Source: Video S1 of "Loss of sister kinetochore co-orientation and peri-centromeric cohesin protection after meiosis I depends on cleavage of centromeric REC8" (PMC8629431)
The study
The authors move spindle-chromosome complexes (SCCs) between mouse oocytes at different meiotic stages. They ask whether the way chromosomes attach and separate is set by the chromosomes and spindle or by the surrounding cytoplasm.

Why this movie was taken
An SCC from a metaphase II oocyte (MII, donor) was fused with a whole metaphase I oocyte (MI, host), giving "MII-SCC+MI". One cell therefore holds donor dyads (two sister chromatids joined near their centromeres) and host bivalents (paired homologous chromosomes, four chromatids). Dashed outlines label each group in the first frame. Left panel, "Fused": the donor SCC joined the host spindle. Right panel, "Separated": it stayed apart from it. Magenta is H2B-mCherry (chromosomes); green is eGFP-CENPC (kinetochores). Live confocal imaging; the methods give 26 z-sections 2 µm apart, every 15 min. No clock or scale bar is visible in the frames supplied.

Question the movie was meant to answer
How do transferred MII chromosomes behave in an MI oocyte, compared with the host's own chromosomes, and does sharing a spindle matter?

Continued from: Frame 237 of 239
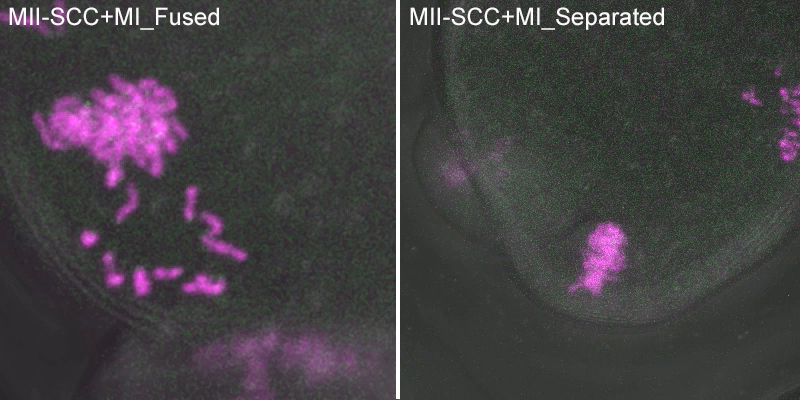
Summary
Each oocyte holds donor dyads and host bivalents in one MI cytoplasm. The movie contains 48 acquisitions, each held for five frames, so at 15 minutes apiece it spans about 11.75 h. For roughly the first 2.5 hours, microtubules (unlabelled) apparently repositioned both sets: the fused oocyte's dyads joined the host array, while the separated oocyte's stayed apart. By about 3 h both separated sets were in anaphase, each partly entering a cortical protrusion, as expected if one APC/C-separase trigger reached both spindles. The fused oocyte followed at about 3.75 h, and its furrow deepened by 4 h. Chromatin lagged in both, mostly clearing over roughly 1.5 h in each. Chromosomes stayed condensed and no nuclei formed. From about 5.75 h the separated oocyte's host chromosomes formed a plate, which loosened as donor rods met it and then recovered. The fused oocyte's plate also became more persistent, with loose rods beside it. By about 8.5 h both resembled metaphase II arrest, which lasted to the end without another anaphase.

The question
The movie answers this partly. Donor dyads probably separated into sister chromatids during the host's anaphase I, while host bivalents yielded chromosomes that aligned like dyads. The separated oocyte shows it best: donor chromatin stretches in two directions (frames 61–76), then appears as rods that never hold a plate, while the host set aligns (91–171), probably capturing a stray donor rod at times. In the fused oocyte, anaphase streaks cannot be assigned (76–81); later loose rods, many with CENPC at one tip, suggest the same outcome. A shared spindle therefore did not evidently change it. This favours chromosome-borne control over cytoplasm alone, but donor sister kinetochores were never resolved, and only one oocyte represents each condition.

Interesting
First, two separated spindles began anaphase within about one acquisition of each other and each drew chromatin into a protrusion (frame 61). The cytoplasm probably shares one trigger, and each chromosome set may induce its own cortical response, as DNA-coated beads do when they cause an ectopic polar body in mouse eggs (PMC3179692). I am fairly confident of the near-synchrony, less of the cause. Imaging securin, a separase sensor and cortical actin would test it.

Second, donor chromatin stayed stretched after anaphase onset (61–76), and the fused oocyte kept a bridge thread to frame 101. Residual cohesin, DNA entanglement or attachment to both poles could explain this. The lag is clear, its cause unknown. Cleaving TEV-sensitive Rec8, or inhibiting topoisomerase II, should separate these causes.

Third, loose rods gathered off the fused plate while arrest continued. Rods close to the plate mostly carried CENPC on the outer tip, but the few scored farthest away mostly carried it on the plate-facing tip (151–237). This fits lone kinetochores drawn from both directions toward a pole lying between, without ending arrest. Confidence is moderate, because CENPC is faint and orientations were sometimes mixed (231). Labelled microtubules, brighter CENPC and separately tagged donor chromosomes would test it.

